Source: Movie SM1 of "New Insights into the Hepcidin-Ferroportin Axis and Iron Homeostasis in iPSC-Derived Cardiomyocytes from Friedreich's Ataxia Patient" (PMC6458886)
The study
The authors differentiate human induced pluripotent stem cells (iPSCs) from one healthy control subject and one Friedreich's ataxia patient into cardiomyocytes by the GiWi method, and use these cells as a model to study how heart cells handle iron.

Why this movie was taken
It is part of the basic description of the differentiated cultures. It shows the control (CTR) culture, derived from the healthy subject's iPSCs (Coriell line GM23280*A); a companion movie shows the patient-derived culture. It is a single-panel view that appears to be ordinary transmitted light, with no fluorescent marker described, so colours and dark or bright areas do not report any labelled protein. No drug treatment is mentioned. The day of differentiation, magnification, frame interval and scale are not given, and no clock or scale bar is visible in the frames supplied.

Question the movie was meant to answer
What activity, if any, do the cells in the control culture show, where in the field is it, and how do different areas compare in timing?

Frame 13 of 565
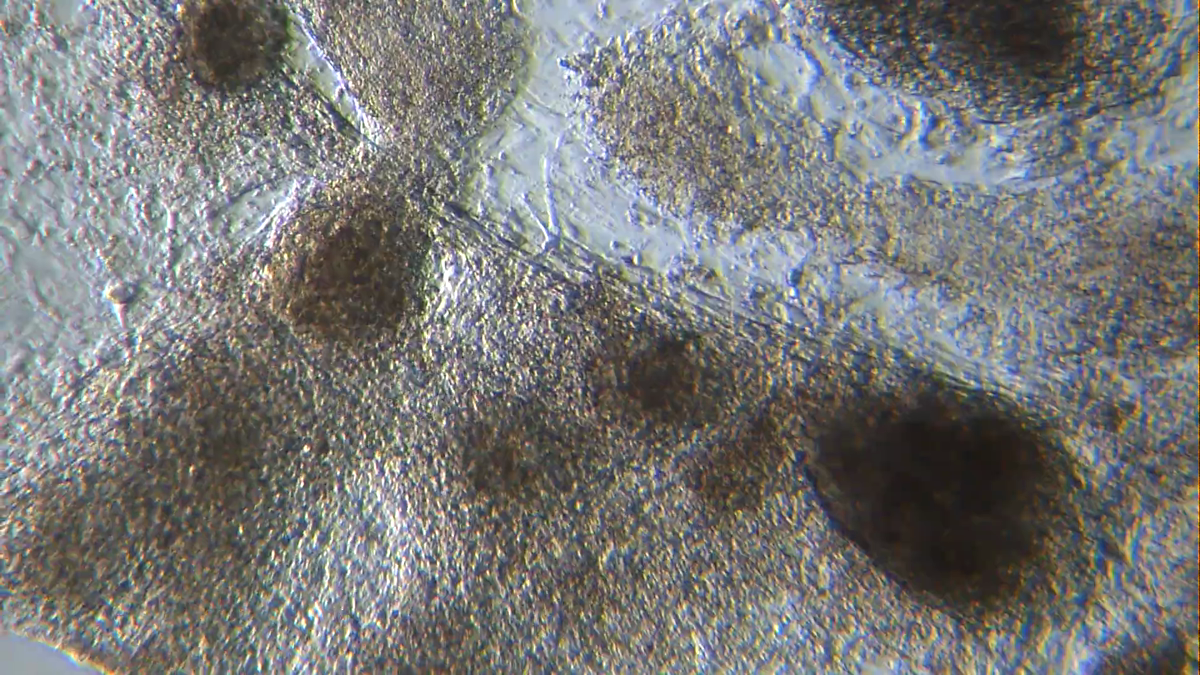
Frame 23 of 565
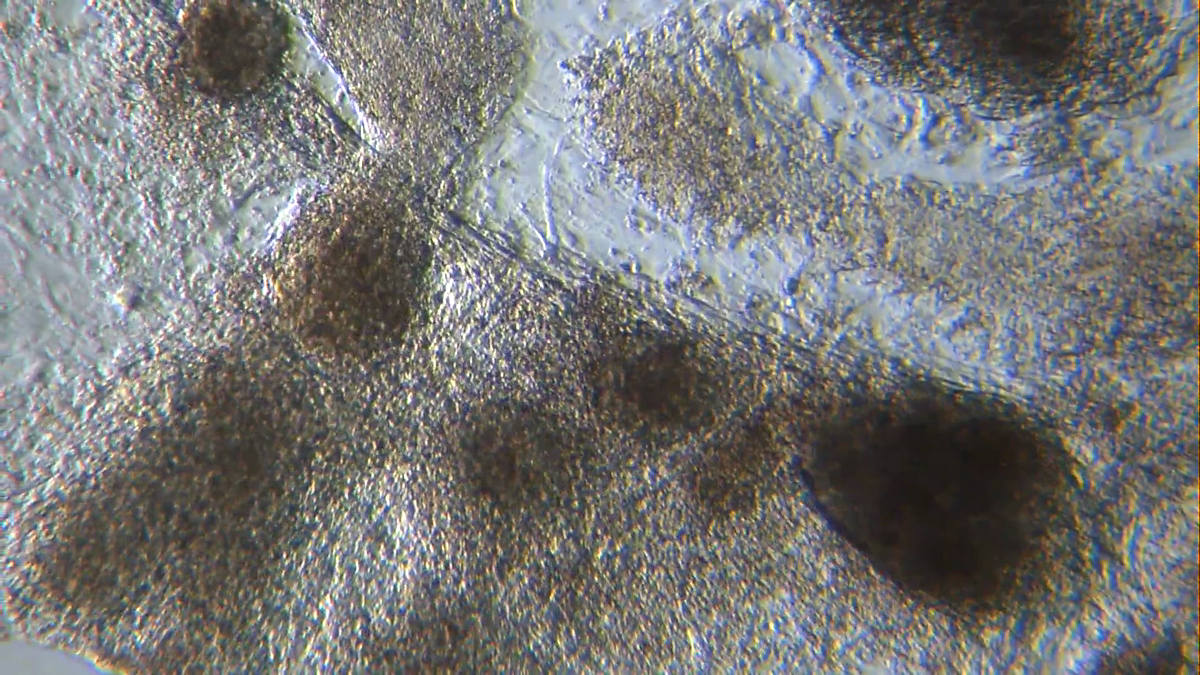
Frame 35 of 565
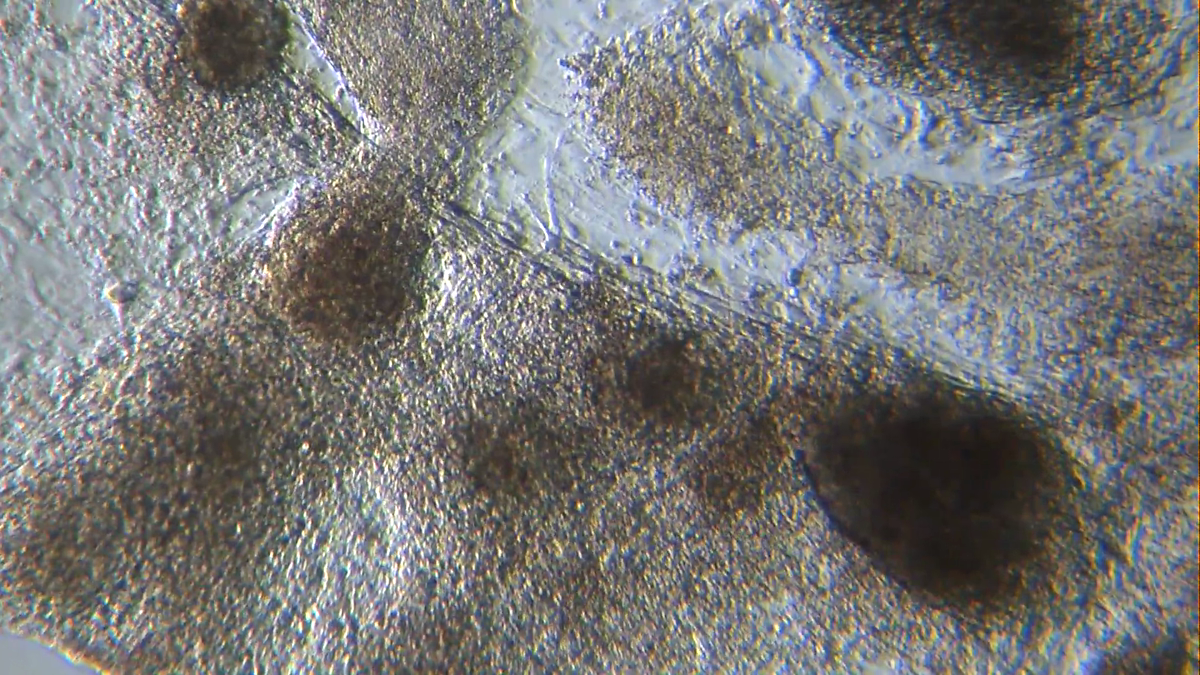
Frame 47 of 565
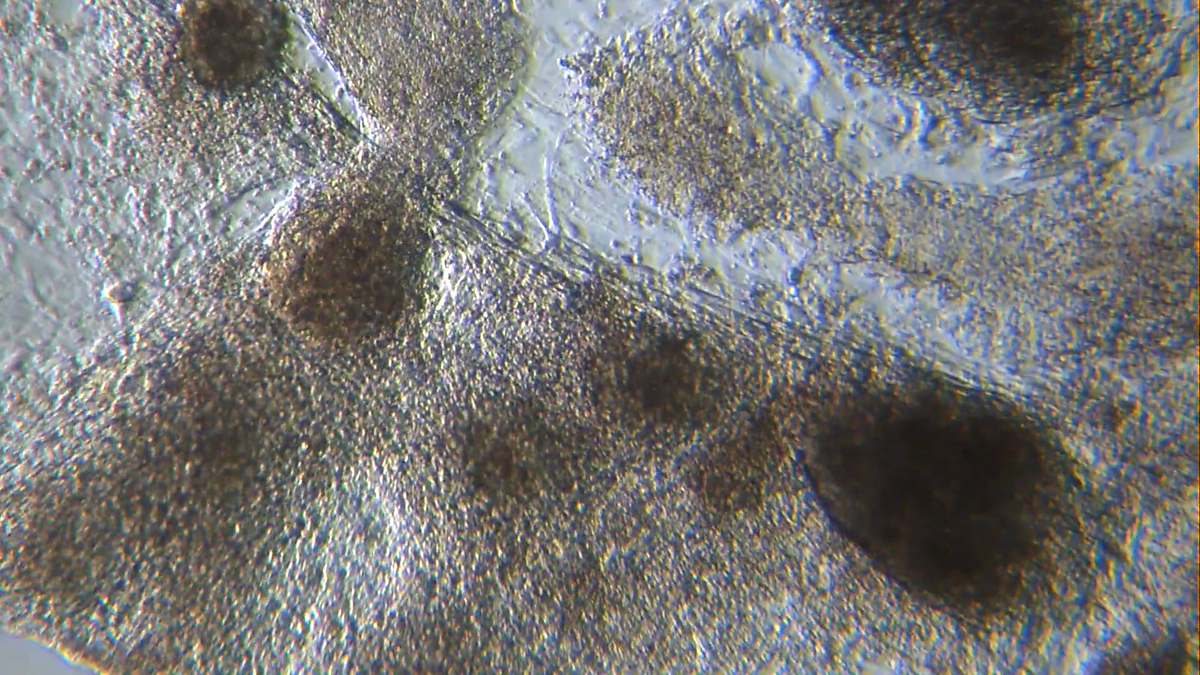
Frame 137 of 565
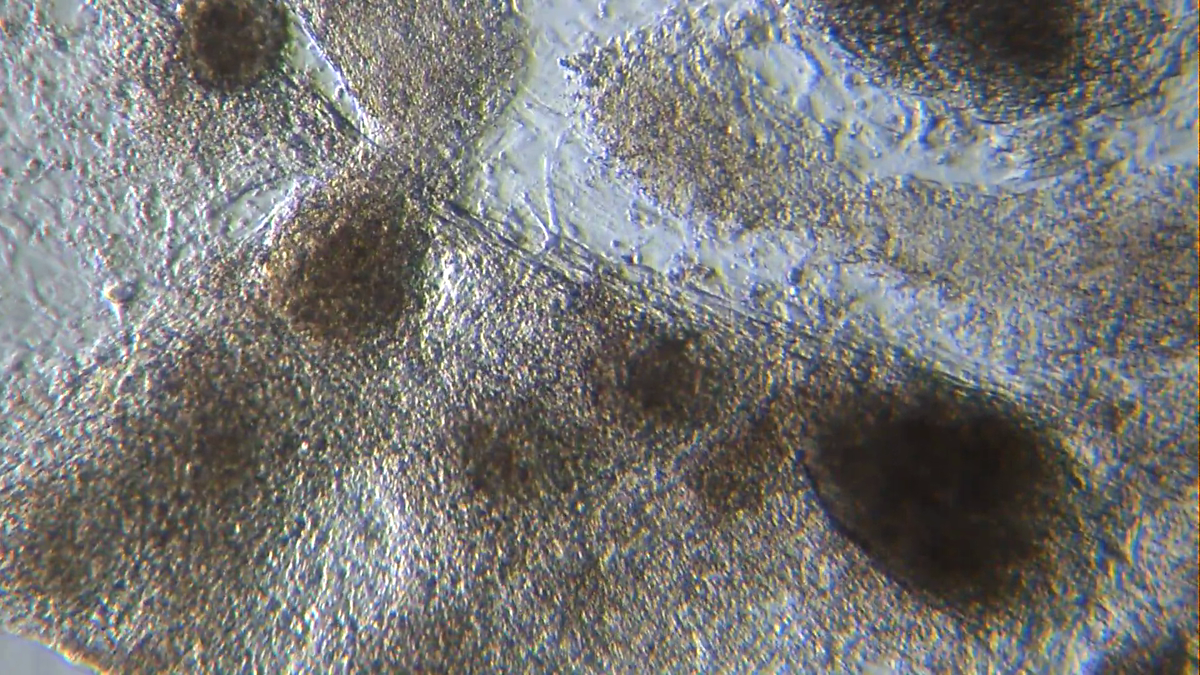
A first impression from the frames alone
Far-edge mound follows the shared rhythm but starts later and lets go earlier than the mat. Seen (notes): the far-edge mound tightens once per mat beat, starting a frame or two after the mat and relaxing about four frames before it at every complete beat. Inference: a mound simply towed by the mat should relax with it, so this mound probably contains its own cardiomyocytes with a shorter twitch, triggered in step. It could hold a different cardiomyocyte subtype or maturity, cells with a shorter action potential, or cells working against a stiffer load. Its movement is small, so a mechanical cause such as counter-pull from tissue outside the field remains possible.

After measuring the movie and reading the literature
One heart-cell mound shares the beat, relaxes early
In one dish of heart cells grown from a healthy person's stem cells, a thick mound at the edge of the view shrinks on all 12 complete beats of the main sheet, starting about one video frame later and letting go two to four frames sooner, for a reason this movie cannot show.

What cannot be tested comes first. The claim of a different, shorter-twitch population needs voltage, calcium, a cut bridge, a wider field and subtype stains; none exists for this field. What follows is motion only: one mound, one movie, 12 beats.

The control culture beats as a broad mat that draws inward every 40-47 frames. Beyond a separate lobe and thin ground, a dark mound is cut by the top edge. On 12 of 12 complete beats it moves once per mat beat and is half relaxed earlier than the mat: by 3.7-4.6 frames against the poorly tracked left mat, 2.0-2.4 against mid mat, and 2.8-4.0 against right-hand mat by local strain. The early release appears without tracking, in phase correlation, and is not a small-amplitude effect. The later start is about one frame, near the sampling limit, and the passive lobe lags nearly as much.

The mound is not towed. It moves away from the mat, loses 2.7-4.1% of projected area on 12/12 beats, and the lobe and gap are stretched. As it lets go, the thin strip and right flat jump towards the mat on 12/12 beats while the mat holds 73-97% of its plateau: a tug-of-war in which one side releases first. Against a tidy story, the left third barely compacts, shrinkage in all directions is not secure, left-flank motion grows towards the frame edge, and the jump is clear in the upper lobe in only 6/12 beats. Part of the contracting tissue may lie out of view.

So 'contracts by itself' is the likely inference; 'different cells' is untested. Working against a stronger neighbour can also end shortening early (established knowledge). Being a dark mound is not sufficient: 1 of 5 relaxes early. The patient movie shows two zones out of phase instead, so 0 of 1 other movies repeats it.

The paper says only that control cultures are remarkably synchronised. All five figures were opened and none plots beating. Figure S1 shows this field as a day-21 still. Nearest known work shows neighbouring regions of long and short action potential in stem-cell-derived clusters. What is left is a label-free mechanical case: real, ordinary in kind, cause unknown.

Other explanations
1. Passive towing by the mat (<3%): excluded by opposite direction, area loss and early release, 12/12 beats.

2. Contraction centred beyond the top edge, pulling or squeezing the visible part (about 17%). Against: near x=976 upward motion falls from 4.4 px at y=96 to 0.3 px at the top row; right-hand blocks move down and left; the upper half loses 3.9% area on 12/12 beats. For: left-flank motion grows towards the top edge, and one principal strain is slightly positive in the tight box. Even so, the early-relaxing contractile tissue would be beside the mound rather than in the mat.

3. Codec, tracker or small-motion artefact (<3% for early release): the lobe control, frame differencing, phase correlation and injection agree. For the onset lag it is a real concern: small compression steps exist and the passive lobe lags almost as much.

4. Mat pull or load-dependent relaxation as the main cause of short duration (about 35%; overlaps with the best explanation): open, no test possible here.

5. Out-of-plane motion or tilt as a full account of the area loss (about 7%): correlation stays >=0.85, but strain is a 2D projection.

6. Rate effect: excluded as the cause, because both regions share every interval, including the short 43 and 40 frames.

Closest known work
Nearest, opened: PMC4700458. Optical mapping of hESC-CM clusters paced at one rate shows adjoining regions of long and short action potential on about a millimetre scale; 14 of 32 clusters held more than one AP group in the two-group analysis. Same: regional duration differences at a common rate in unsorted stem-cell-derived cardiac tissue. Differs: voltage, paced, hESC clusters. Left as new: only that the mechanical counterpart is seen label-free in one spontaneous iPSC field, with a tug on the bridge.

PMC7511828 (opened): hiPSC-CM sheets with motion vectors and field potentials; contraction starts at multiple sites and relaxation from a geometric centre. Same: contraction and relaxation order differ within one culture. Differs: uniform sheet, no separate mound.

PMC4821177 (opened): review of coupled muscle 'duplexes', with later activation of the faster-contracting element described as the physiological arrangement. Same: late-starting fast element coupled to a slower one. Differs: isolated or virtual muscle.

PMC13628578 (not opened; abstract): spatially resolved electromechanical metrics of hiPSC-CMs. PMC5472743 (not opened; abstract): FRDA iPSC-CM electrophysiology.

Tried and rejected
Far-left mat as sole comparator: tracking too poor, other mat areas added. 'Thick mounds relax early': 1 of 5 only. Small amplitude making relaxation look early: rejected by lobe and injection. My earlier statements that the mound compacts in both axes and that displacement converges wholly within view: narrowed after principal-strain, sub-region and bootstrap tests. Bridge jump everywhere: upper lobe passes 0.2 px in only 6/12 beats. The lower-right dark mound's short displacement trace (11.9 frames) is not borne out by its strain. Full-resolution FRDA tracking hit the search limit, repeated at half resolution. Checks stopped with errors after printing, a check before; only printed values are used.

